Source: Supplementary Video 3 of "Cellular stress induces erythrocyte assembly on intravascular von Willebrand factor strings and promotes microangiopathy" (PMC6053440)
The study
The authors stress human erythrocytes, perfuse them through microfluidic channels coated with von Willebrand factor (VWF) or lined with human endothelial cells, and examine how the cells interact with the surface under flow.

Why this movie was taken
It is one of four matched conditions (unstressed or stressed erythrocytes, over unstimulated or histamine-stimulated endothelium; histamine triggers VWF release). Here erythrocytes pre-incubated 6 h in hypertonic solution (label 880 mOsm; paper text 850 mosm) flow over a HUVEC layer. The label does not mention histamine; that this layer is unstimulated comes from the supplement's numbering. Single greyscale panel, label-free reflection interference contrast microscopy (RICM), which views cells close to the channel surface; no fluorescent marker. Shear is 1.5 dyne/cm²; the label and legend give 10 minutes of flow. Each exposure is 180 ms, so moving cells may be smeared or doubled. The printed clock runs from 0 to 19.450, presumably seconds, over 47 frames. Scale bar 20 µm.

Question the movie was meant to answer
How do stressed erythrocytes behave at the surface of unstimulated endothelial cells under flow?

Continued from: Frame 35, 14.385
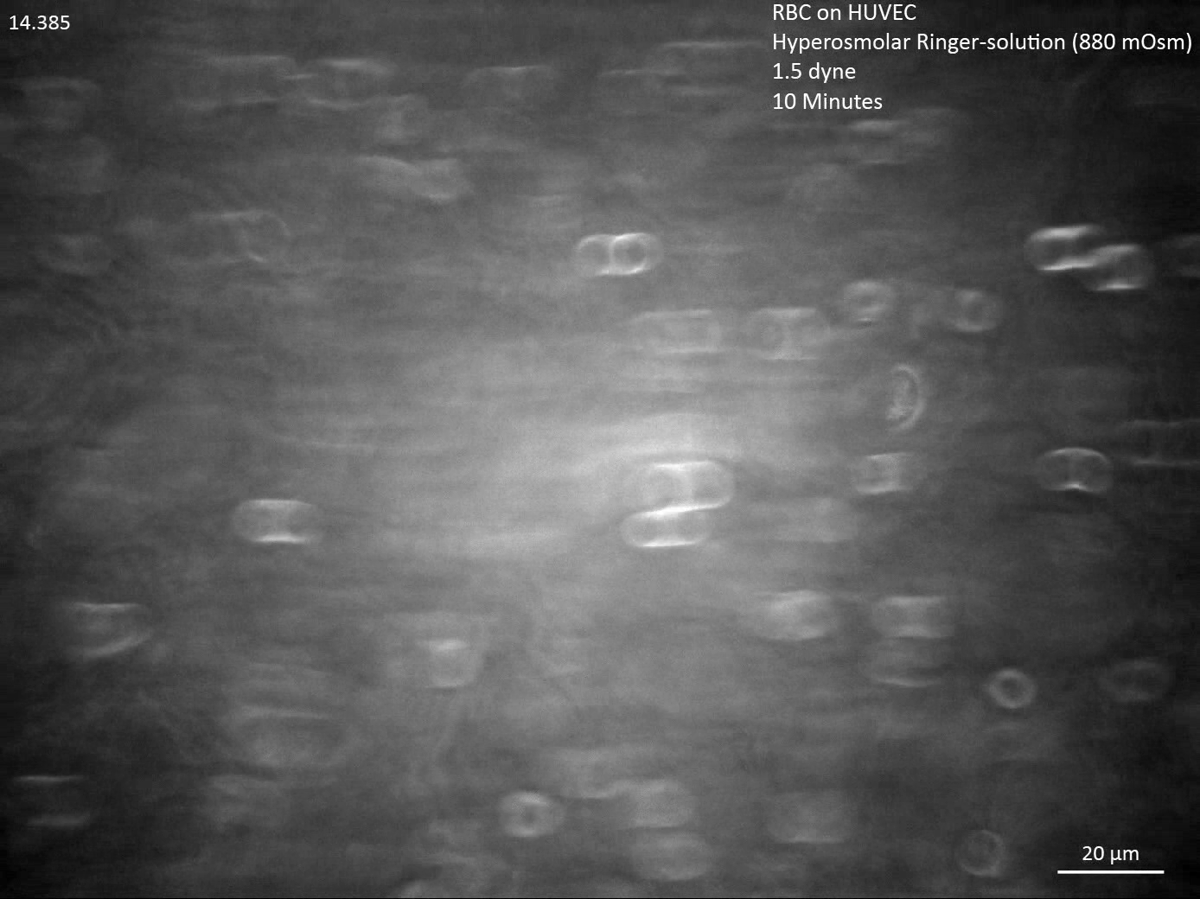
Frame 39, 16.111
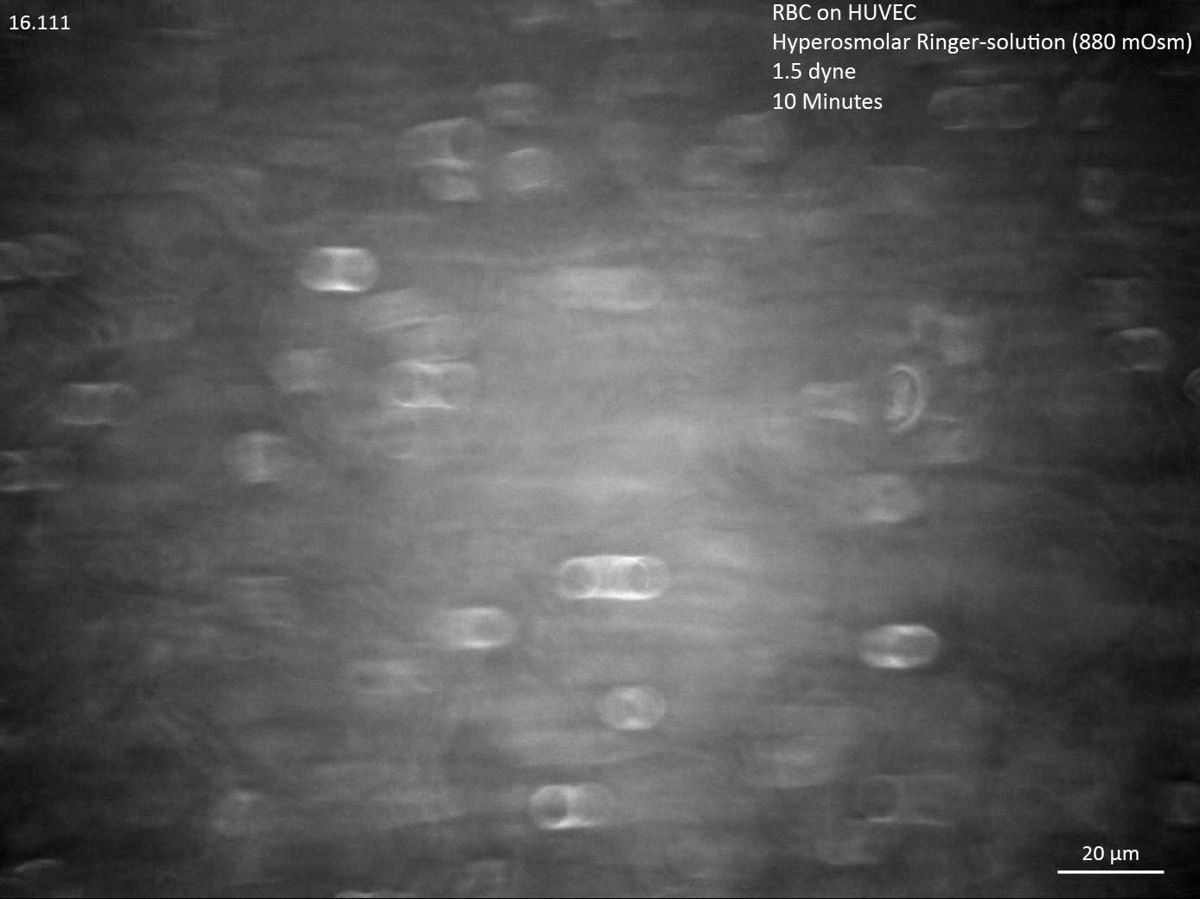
The stressed erythrocytes still reach the unstimulated endothelium and leave again. The candidate hold near the lower downstream edge failed, its place emptying within half a second.

One bright erythrocyte in the lower layer probably averaged 80, 70, then 90 µm/s over successive stretches. Midway it appeared as a sharp, obliquely lying ring, while another cell at that moment was still doubled after averaging about 115. A pulse shared by all cells does not explain this difference; a brief contact or change of tilt could.

Another erythrocyte briefly overlapped the granular cell's downstream side and was gone by the next view. A second then curved against its flank, probably passing at about 80–85 µm/s, although a faint outline left nearby could instead be that cell delayed.

A compact oblique body and a streak with a thin bent edge appeared transiently, consistent with erythrocytes tilting or tumbling. Only the granular cell persists in place.

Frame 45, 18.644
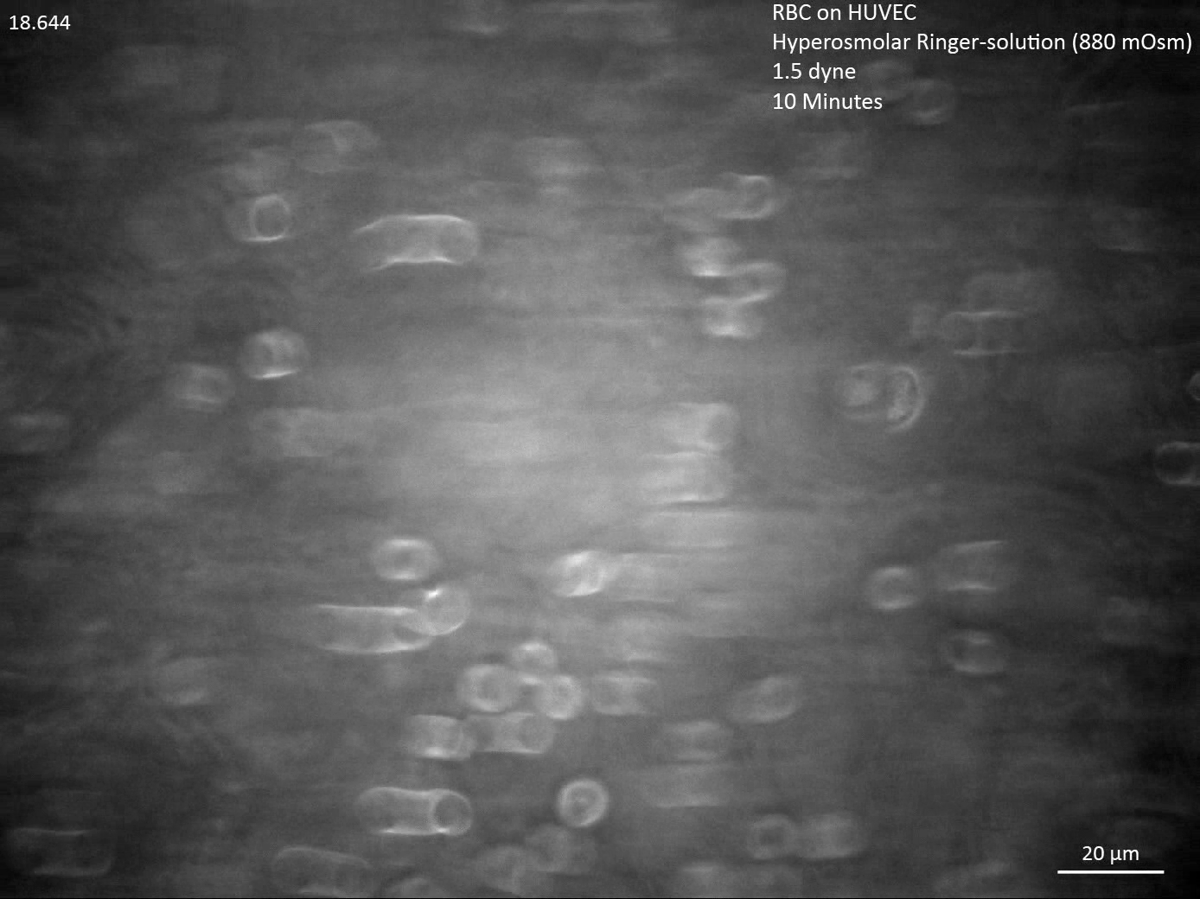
The unstimulated endothelium still returns stressed erythrocytes to the flow, but slow cells have gathered again. In the lower mid-layer, two rings appeared side by side half a second ago, and the group has since rearranged and gained members. One ring lies within about 2 µm of an earlier one, making it a candidate hold, though crowding makes replacement equally plausible.

Before this, two bright erythrocytes there covered about 90 µm/s. By the likeliest matches, some neighbours now make only 40–60, while a newly arrived sharp ring went on at about 95. Such unequal speeds require local effects.

The stop line near the lower downstream edge worked again at 18.2 s: an erythrocyte stood there as a crisp ring with a blurred copy just downstream, so it was probably let go during the exposure, and the place is now empty. A very bright ring near the lower upstream edge, close to where one paused at 10.1 s, has also gone.

At the granular cell, one erythrocyte pressed against its upstream face and cleared within half a second. Another now presses there after arriving at about 50 µm/s; its capture is unproven. Long oblique streaks in mid-layer lasted only one view, consistent with tilting or tumbling.

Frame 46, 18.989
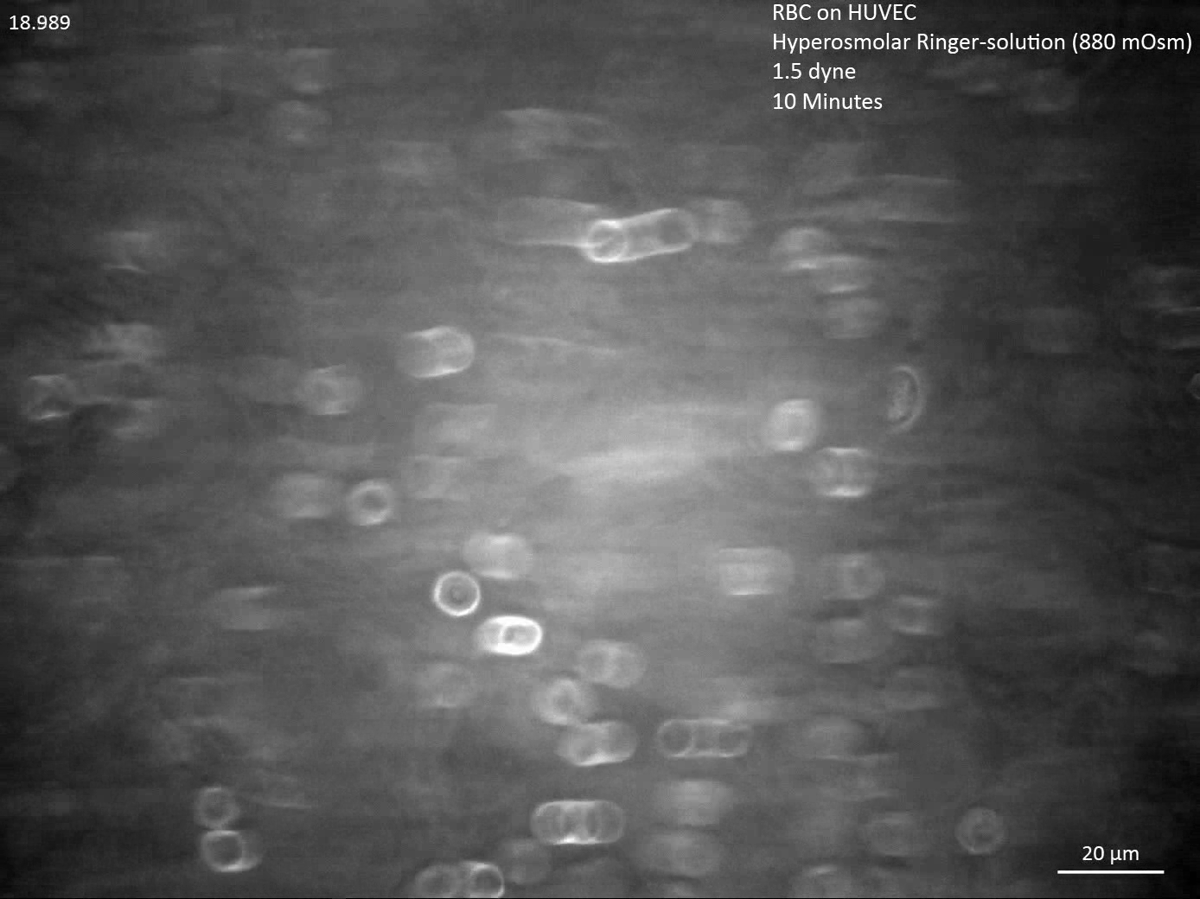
The unstimulated endothelium again lets go of the erythrocyte that reached the granular cell: it pressed against the upstream face and was gone 0.35 s later, so that was not capture. Another now approaches, probably at about 50 µm/s, while the granular cell stays fixed.

The crowded lower mid-layer group has shifted downstream. A ring again lies about 1 µm from an earlier one, but it and its neighbour keep nearly the spacing of the trailing pair, so they most likely advanced together at about 40 µm/s and replaced the earlier occupant. That weakens my candidate hold.

A stronger candidate lies just upstream of the group: a crisp, bright ring about 4–5 µm from where another bright erythrocyte sat. If they are one cell, it almost stopped, while a very bright neighbour probably made about 65 µm/s. Its slight sideways offset leaves room for a newcomer.

Elsewhere traceable cells mostly cover 45–90 µm/s, and one bright upper-layer cell probably about 120. Slowing remains local and apparently reversible.

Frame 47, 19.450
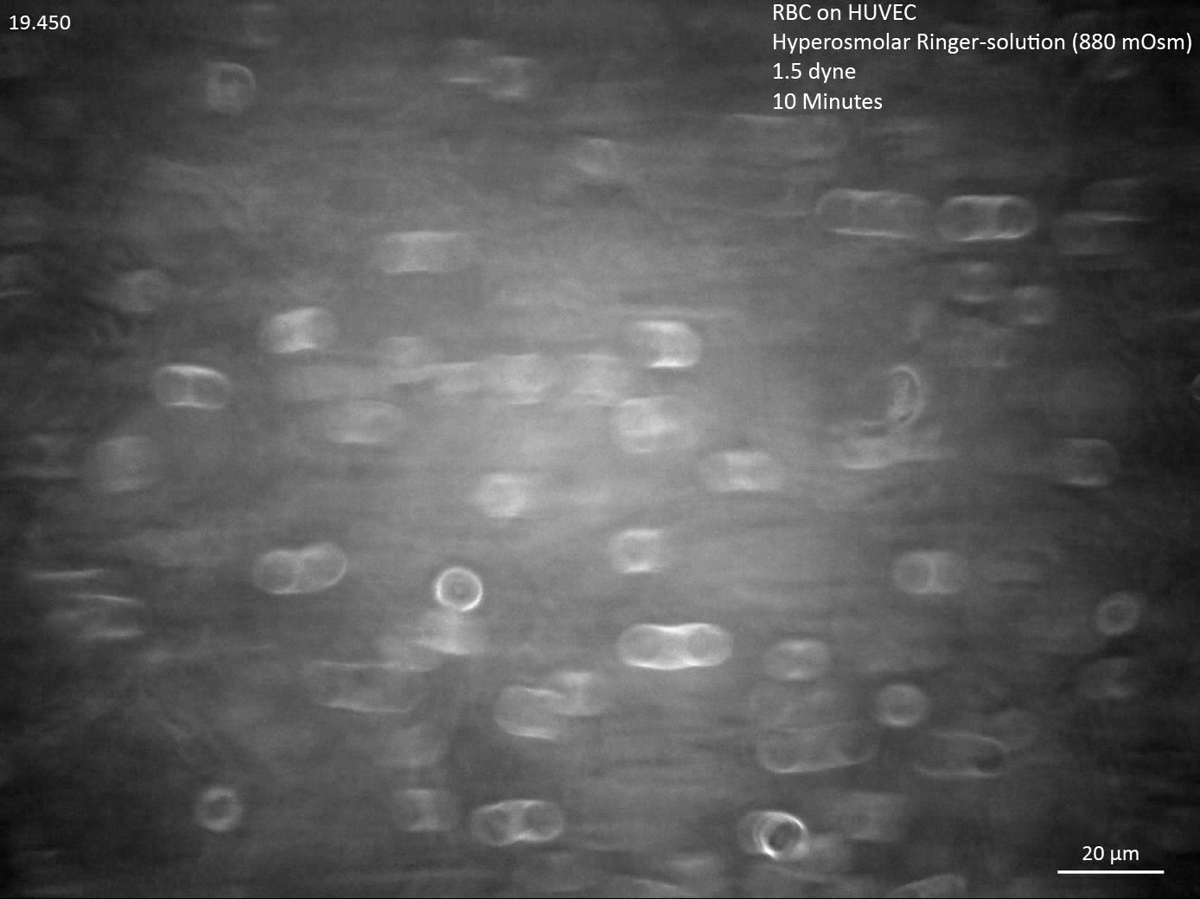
At least one stressed erythrocyte now appears held on the unstimulated endothelium. The crisp ring in lower mid-layer shifted less than about 1 µm in 0.46 s, mostly across the flow, keeping its size, brightness and central spot. Replacement is therefore unlikely. Flow has not paused: its very bright neighbour probably advanced about 31 µm (near 68 µm/s), matching its smear, and another bright cell made roughly 90.

A second ring, near the lower upstream edge, also stayed within about 1 µm while its partner left. It is duller, so replacement is harder to exclude, and other erythrocytes had paused at that place earlier in the movie.

Stressed erythrocytes can therefore resist shear here, with no histamine on the label, though rarely. In other work, hyperosmotic shock exposed phosphatidylserine and increased binding to endothelium, partly through endothelial CXCL16 (PMC3577872), and calcium-loaded erythrocytes attached to untreated HUVEC, but far more to histamine-activated ones (PMC5332109). Neither ligand nor VWF is imaged here, and a pocket in the monolayer could also shelter a cell. The movie ends before showing whether either hold lasts. Most cells still pass, and the one approaching the granular cell is not clearly retained.

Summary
The system models a vessel wall: shear carries osmotically stressed erythrocytes close over living endothelium, where drag, collisions and any adhesive bonds compete. Throughout the 19.45 s, most erythrocytes kept moving downstream, with traceable cells averaging about 40–120 µm/s. Such speeds may need no bonds if flat discs travel close to the wall. One granular, crescent-edged structure, about 13 by 8 µm and circled by contour fringes, stayed fixed and is probably part of a raised endothelial cell. Erythrocytes slowed against it, notably around 3.5–5, 6.8, 9.3, 16.9 and 18.6 s, but all those resolved left within about a second. Bunches formed in the lower mid-layer and dispersed around 9.8–10.1 and 11.9–12.7 s, and regathered by 18.6 s. Near the lower downstream edge, sharp rings stopped on the same short line in 11 of the 47 frames, within about 1 µm along the flow; none stayed, and two were caught letting go. Unequal speeds of neighbours, and sharp or blurred ends not shared across the layer, point to local effects more than to a perfusion pulse. Between 18.989 and 19.450 s, one erythrocyte apparently stayed within about 1 µm while others passed; a second, less certain one may have done so.

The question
Partly answered. Over this endothelium, stressed erythrocytes mostly translocate, often slow, stop briefly at favoured places and do not visibly accumulate. That it is unstimulated fits both the numbering and its label, which lacks the histamine line its stressed partner movie carries. The frames at 0, 5.984, 12.314 and 14.385 s show changing erythrocytes around the same granular structure; 0.460, 4.718, 8.861, 12.314, 13.925 and 18.184 s show the shared stopping line. The best candidate hold, at 18.989–19.450 s, lasts only 0.46 s before the movie ends, so firm adhesion is unproven. The matched movies set this between extremes. With histamine, stressed erythrocytes give about three times as many sharp rings, and at least three stay in place for nearly the whole recording. Unstressed erythrocytes, with or without histamine, give almost no resolved rings, only fast streaks (for that pair the labels and the supplement's numbering disagree about which had histamine). So stress appears to bring erythrocytes to the surface and stimulation to keep them there, with one movie per condition, focus and cell density not controlled, and VWF not imaged. Rolling cannot be separated from near-wall drag.

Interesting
First, different erythrocytes stopped again and again on one short line in the monolayer. A raised cell border, a pocket or a strip of adhesive ligand could do this. I am confident of the recurrence, unsure of the cause. Speed maps with inert discs, topography, and staining for VWF and junctions over the same area would help.

Second, an erythrocyte apparently stopped at the end while neighbours moved at about 70–90 µm/s. Exposed phosphatidylserine binding endothelial CXCL16 (PMC3577872) or a little basal VWF might hold it, or relief might shelter it. I am fairly sure of the stop, unsure of the cause. Longer, faster recording with annexin V and VWF labelling, plus blocking each, would test this.

Third, sharply imaged erythrocytes look like smooth rings about 8–9 µm across, not obviously crenated. They may have recovered shape, or exposure and resolution may hide crenation. Confidence is low to moderate; short-exposure imaging, volume measurement and deformability tests before and during perfusion would decide.

